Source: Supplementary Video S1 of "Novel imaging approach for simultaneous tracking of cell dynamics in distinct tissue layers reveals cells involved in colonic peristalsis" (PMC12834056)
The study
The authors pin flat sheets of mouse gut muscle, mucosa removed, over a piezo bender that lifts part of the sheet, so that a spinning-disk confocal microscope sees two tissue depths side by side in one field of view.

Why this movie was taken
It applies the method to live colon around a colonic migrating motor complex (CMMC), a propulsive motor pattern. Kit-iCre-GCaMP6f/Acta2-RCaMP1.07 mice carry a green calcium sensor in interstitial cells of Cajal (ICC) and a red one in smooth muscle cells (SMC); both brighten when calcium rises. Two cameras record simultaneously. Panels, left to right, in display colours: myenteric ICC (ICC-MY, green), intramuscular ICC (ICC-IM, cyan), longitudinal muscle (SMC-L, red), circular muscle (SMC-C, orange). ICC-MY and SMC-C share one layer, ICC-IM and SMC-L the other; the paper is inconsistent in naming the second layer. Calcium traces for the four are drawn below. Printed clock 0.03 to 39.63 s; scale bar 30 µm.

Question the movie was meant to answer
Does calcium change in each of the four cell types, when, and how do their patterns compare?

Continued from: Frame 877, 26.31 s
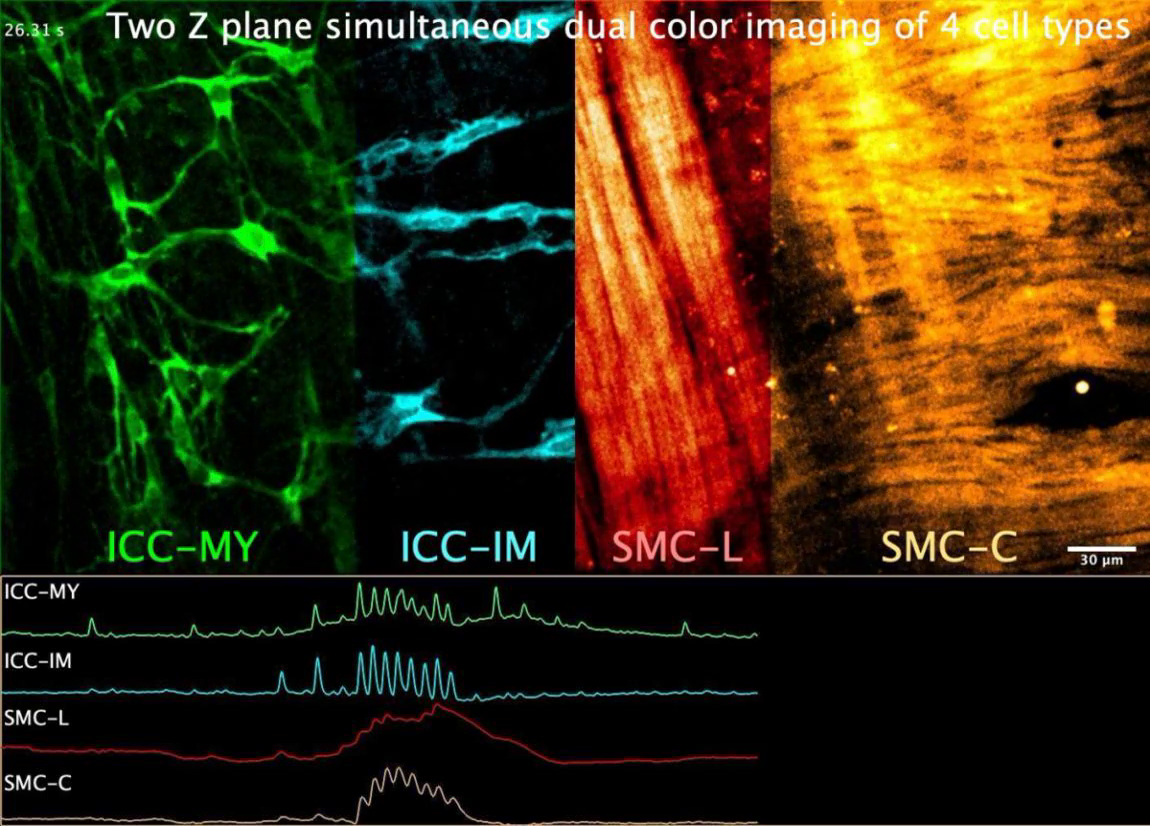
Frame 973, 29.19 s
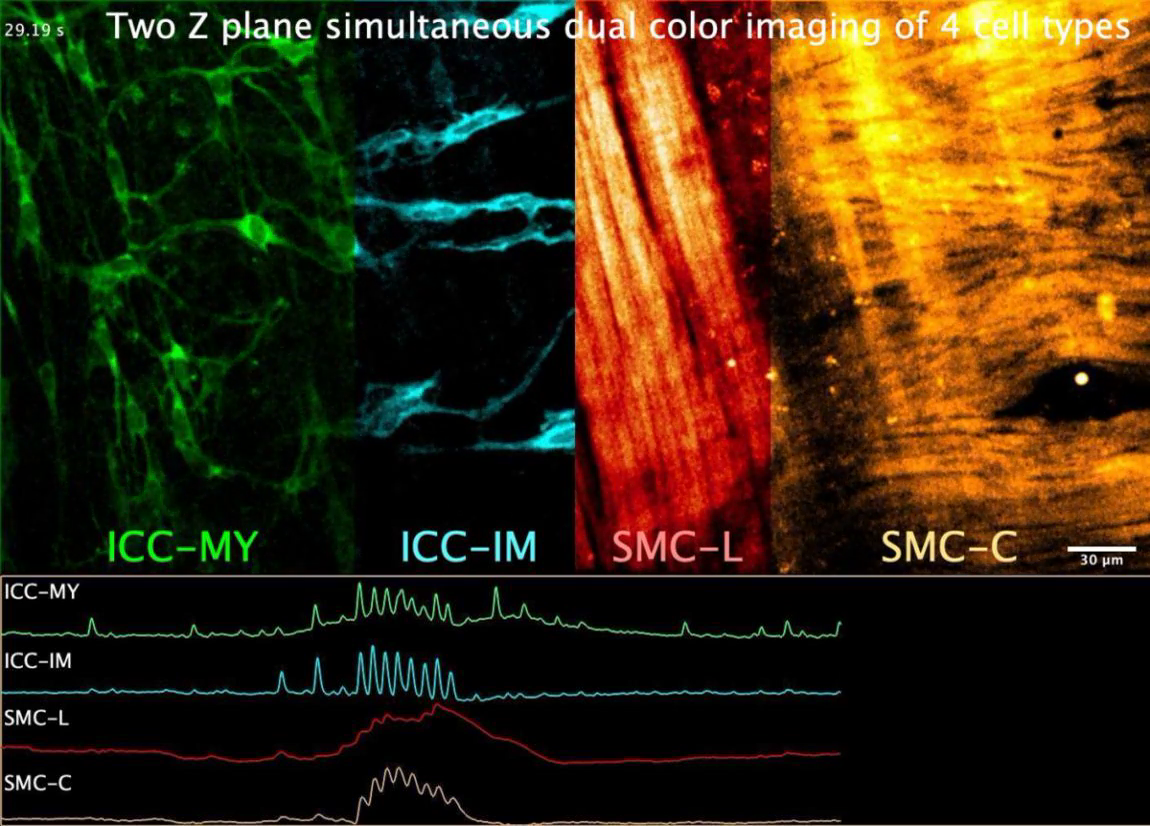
The ICC-MY network continues to fire, and one flash brings in longitudinal muscle. The flash at 26.31 s fades by 26.76 s without a clear RCaMP response. The next, at 27.2 s, lights bodies and processes across much of the web, and longitudinal RCaMP rises by about 18%, peaks near 27.3 s and decays over roughly a second. Circular muscle changes by only about 2 to 3%. A third flash at 27.75 s fills most of the web but largely spares the central body, and muscle does not respond. After a quiet second another begins near 29.0 s and is already fading at 29.19 s.

Flashes of similar size thus differ in whether muscle follows, so ICC-MY calcium alone does not set muscle calcium. Motor neurons that sometimes reach longitudinal muscle as well as ICC-MY would explain this. The changing set of active cells also allows for local store release with spread.

One lower ICC-IM body and the bodies beside the border brighten with the 27.2 s flash; most long ICC-IM change little. All layers then slide about 3 µm along the longitudinal fibers by 28.5 s with their spacing kept. This follows the longitudinal calcium rise, so contraction of that layer probably contributes.

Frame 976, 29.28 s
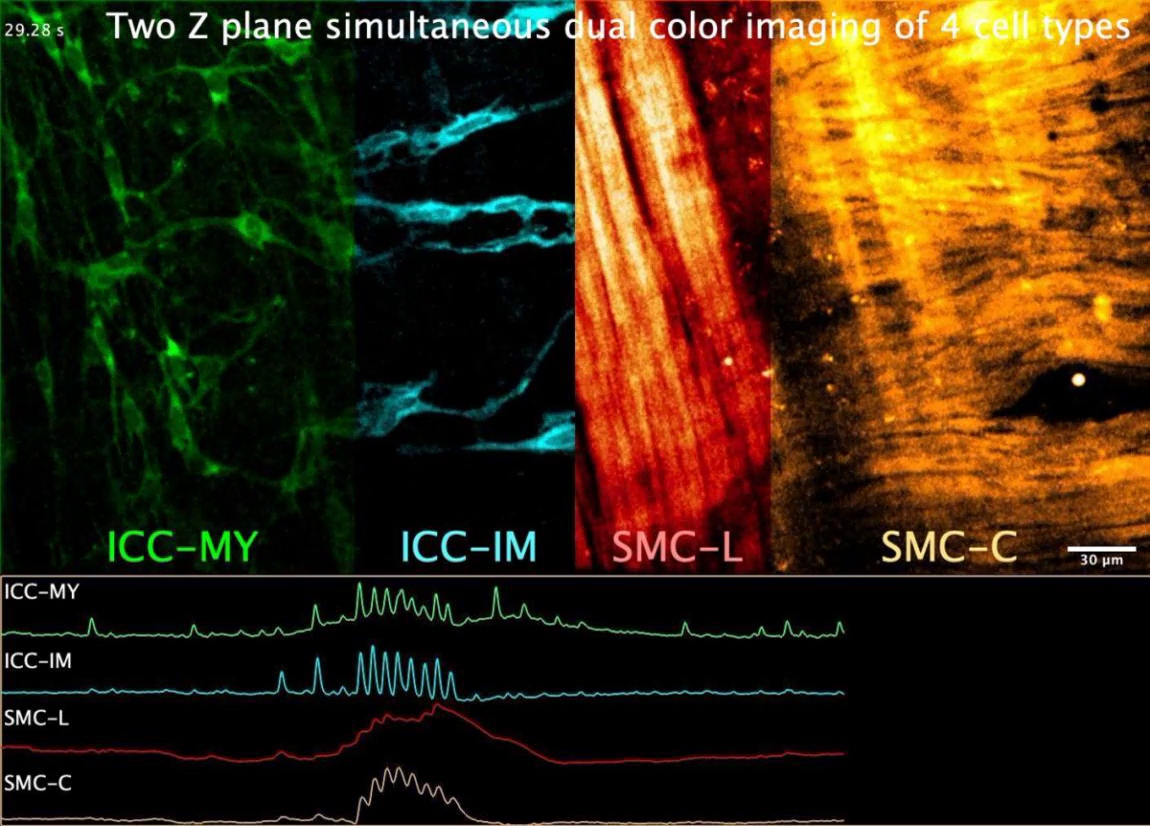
The ICC-MY web finishes its latest flash just as longitudinal muscle calcium steps up. GCaMP6f dims in the central body, its long processes and much of the upper web, while one body in the lower web stays relatively bright. That uneven decay fits calcium being released and cleared on slightly different schedules in different cells.

Longitudinal RCaMP rises by about 4% over this 0.1 s, across bundles, while circular muscle and the long ICC-IM stay near baseline. The rise comes about 0.2 s after the ICC-MY peak, so a delayed response to that excitation is possible, as is a separate neural input to the longitudinal layer.

All layers also jump about 1 to 2 µm along the circular fibers. So abrupt a shift cannot result from a calcium rise that has only just begun, because force lags calcium; it is more likely a tug from elsewhere. A slight focus change with it could exaggerate the ICC-MY dimming and distort this small muscle rise.

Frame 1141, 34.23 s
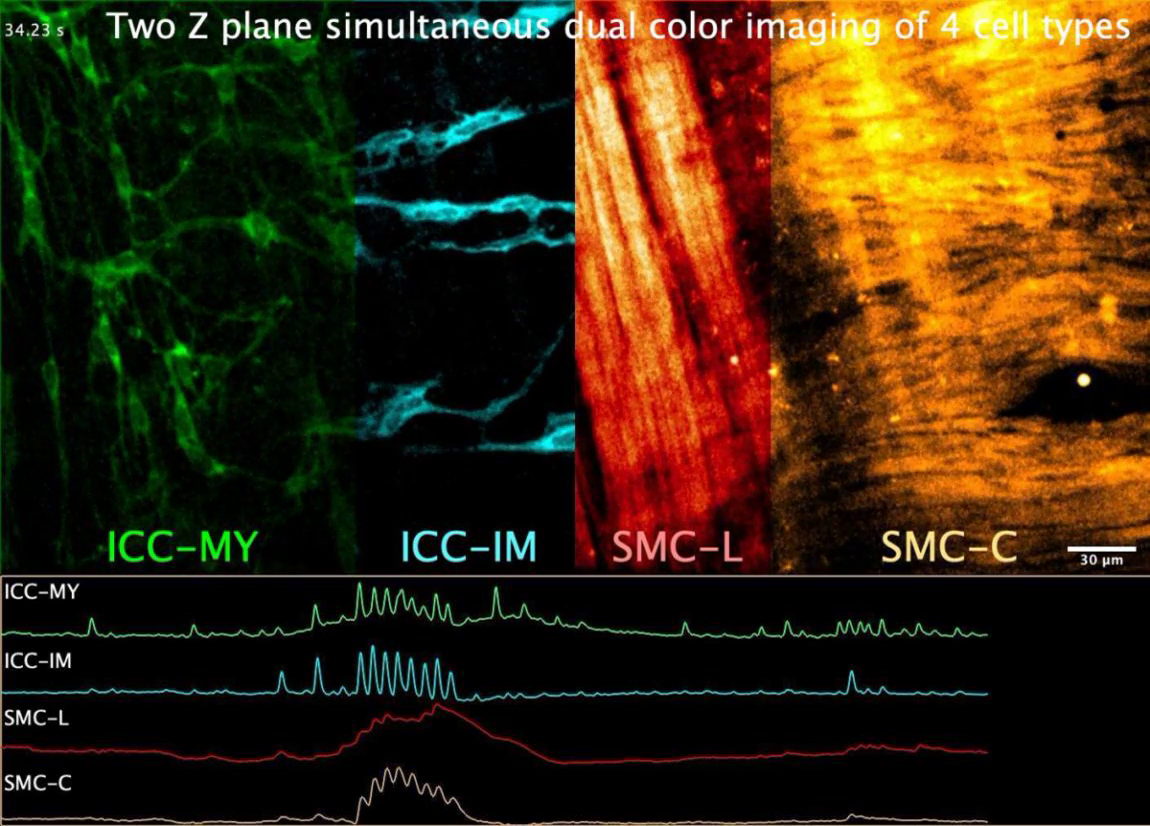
The ICC-MY network fires strongly again, breaks into scattered single-cell activity, and then recovers network flashes. A flash at 29.46 s fills the web, cells farthest from the ICC-IM border peaking about 0.1 s later. The ICC-MY trace draws further pulses to about 30.6 s, 0.3 to 0.5 s apart, but in the web these involve only a few cells. ICC-IM give one clear peak on their trace near 29.5 s, circular RCaMP a small bump, and longitudinal RCaMP, already raised, decays by about 30.1 s. A short enteric volley is likely, resembling a weak or aborted motor complex, though most of the long ICC-IM in view change little.

Activity then fragments: ICC-MY around the upper open space flash at 30.9 and 31.5 s, and a different cell, far from the ICC-IM border, at 30.6 and 31.8 s, as local store release would predict.

Network flashes return at 32.9 and 33.6 s. Only the second is followed by longitudinal muscle, whose RCaMP rises about 9% and decays, and the tissue then slides 2 to 4 µm along the longitudinal fibers. By 34.23 s the web is dim. As before, some ICC-MY flashes come with longitudinal excitation and others of similar size do not.

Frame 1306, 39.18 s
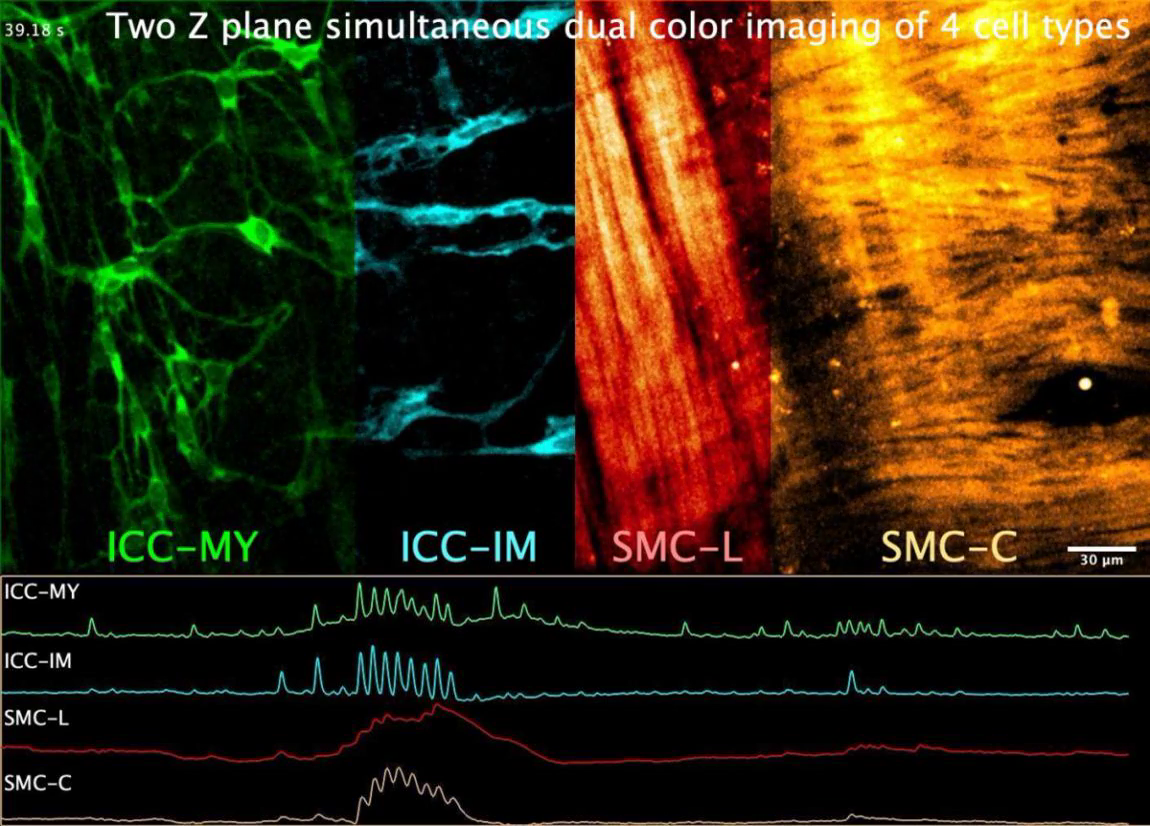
The ICC-MY network keeps flashing, mostly without engaging muscle. GCaMP6f lights nearly the whole web at 34.6 s, then faintly at 35.2 s, more fully at 35.95, 36.75 and 37.5 s, and strongly again at 39.1 s, remaining bright at 39.18 s. Gaps of mostly 0.7 to 1.6 s make the rhythm loose. Near 38.3 s only a cell far from the ICC-IM border brightens. The drawn trace misses the large 34.6 s flash, so it again appears to represent only part of the web. The tissue shifts only about 1–3 µm, so these are mostly true calcium rises. The central body fires in nearly every flash and dims between them, consistent with repeated store release and refilling; intermittent neural input to ICC-MY remains possible.

Longitudinal muscle responds to one of these flashes: RCaMP rises about 8% at 36.75 s and decays within a second. The larger flashes at 34.6, 37.5 and 39.1 s leave it unchanged, and circular muscle stays flat throughout. The bodies beside the border fire with the web, while the long ICC-IM stay near baseline. ICC-MY activity alone thus seems insufficient to raise muscle calcium; the occasional longitudinal response probably needs an additional input.

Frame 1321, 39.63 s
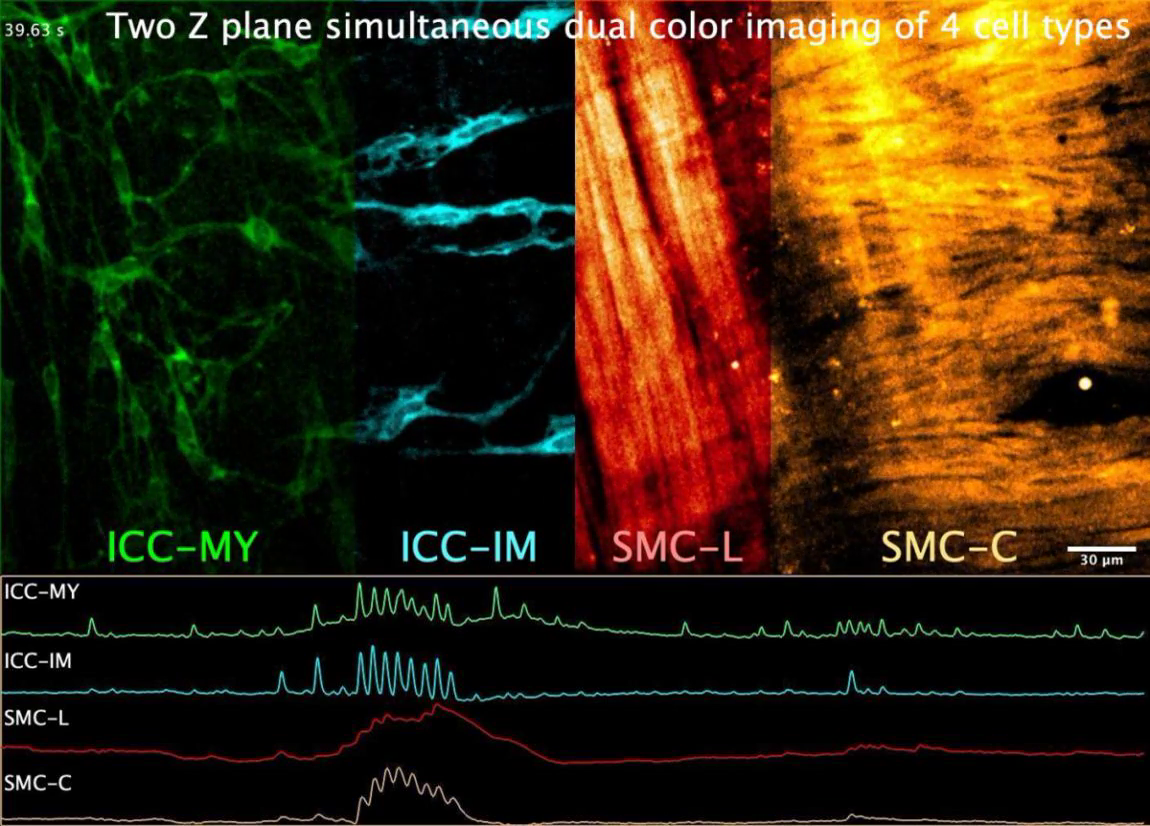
The ICC-MY network ends its flash within about 0.1 s, and muscle again fails to respond. GCaMP6f falls sharply in the central body, its processes and the lower web by 39.27 s. The cells barely move, so the fall is probably rapid calcium removal, and flashes lasting only about 0.3 s are normal for this web.

A separate ICC-MY body far from the ICC-IM border brightens near 39.45 s, after the others have dimmed, consistent with staggered store release. The faint bodies and processes beside the border fade with the flash, as they did in earlier ones, while the long ICC-IM change little.

RCaMP stays flat in both muscles. Calcium thus changed in all four cell types. Longitudinal muscle showed brief rises with some ICC-MY flashes, but the large, sustained rises of both layers came only during rhythmic firing of both ICC types, probably the CMMC.

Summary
Two crossed muscle sheets contract when calcium rises, and ICC are thought to relay neural and intrinsic excitation to them through gap junctions. From the start ICC-MY flashed as a network (3.1, 3.8, 6.7, 8.3, 9.0 s), and longitudinal muscle gave brief calcium rises with some flashes (3.1, 3.8, 7.3 s). Pulses reaching ICC-IM and muscle then came near 9.75, 11.0, 11.85 and 12.5 s, the gaps shrinking from 1.2 to 0.6 s. From 12.4 to 15.7 s, eight ICC pulses came about 0.45 s apart, roughly 2.2 Hz, probably a neurally driven CMMC. Circular RCaMP stepped up with them, peaked near 13.8 s and was near baseline by about 16.5 s. Longitudinal bundles, followed as they moved, pulsed from 9.5 s and lost most of their rise by about 16.4 s. ICC-MY then kept flashing, often across the web, roughly every 0.5 to 1.6 s, mostly without muscle. Longitudinal muscle again rose briefly near 17.2, 27.3, 29.3, 33.7 and 36.75 s. The sheet was towed up to 25–39 µm along the circular fibers by 13.2 s, with shear but under 1% local circular strain, and ended within about 5 µm of its starting position.

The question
Calcium changed in all four cell types. ICC-IM made sharp pulses that fell almost to baseline, nearly all around the complex. ICC-MY pulsed with them and also fired throughout the recording. Circular muscle was recruited strongly only in the complex, where it summed with a clear ripple. Longitudinal muscle responded earlier and more readily, also with a ripple, and did not clearly outlast circular muscle.

Comparison is only partly answered. The drawn traces miss several network-wide ICC-MY flashes and brief longitudinal rises, so they probably sample small regions. Tissue sliding through fixed regions exaggerates the slow longitudinal rise and fall, and lost focus hides much of the lower ICC-MY web from about 11 to 22 s. Sensor kinetics blur ICC-to-muscle order, the brightest muscle is near the top of the display range, and neither neural activity nor CMMC propagation was recorded.

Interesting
1. ICC-MY flashes came with or without longitudinal muscle. Flashes at 27.2 and 33.6 s were followed by RCaMP rises of about 18% and 9%; equally strong ones at 23.7, 34.6 and 39.1 s were not. ICC-MY calcium alone seems insufficient, and motor neurons reaching both cell types on some occasions could explain it. I am fairly sure of the dissociation, less of its cause. Tetrodotoxin, store-release blockers, and optogenetic activation of ICC with and without nerve block would test it.

2. The muscle layers were driven partly separately. Longitudinal muscle responded alone outside the complex and strongly at 11.85 s, whereas circular muscle followed the pulses near 14.25 and 15.6 s that longitudinal muscle did not. Different innervation or thresholds could explain this. Confidence is moderate because of motion. Contraction-inhibited tissue with a calcium-insensitive reference label, then nerve blockers, would help.

3. ICC order shifted within the rhythm. ICC-MY led slightly at 12.36 s, lagged by about 0.1 s near 13.9 s, and led again near 15.5 s. Variable neural delays or several initiation sites are possible; in colonic submucosal ICC, the firing sequence within the network also varies over time [PMC7806270]. Confidence is low to moderate, because the shifts are close to the 0.1 s resolution. Faster imaging of many CMMCs with cell-by-cell timing and simultaneous motor neuron recording would test it.

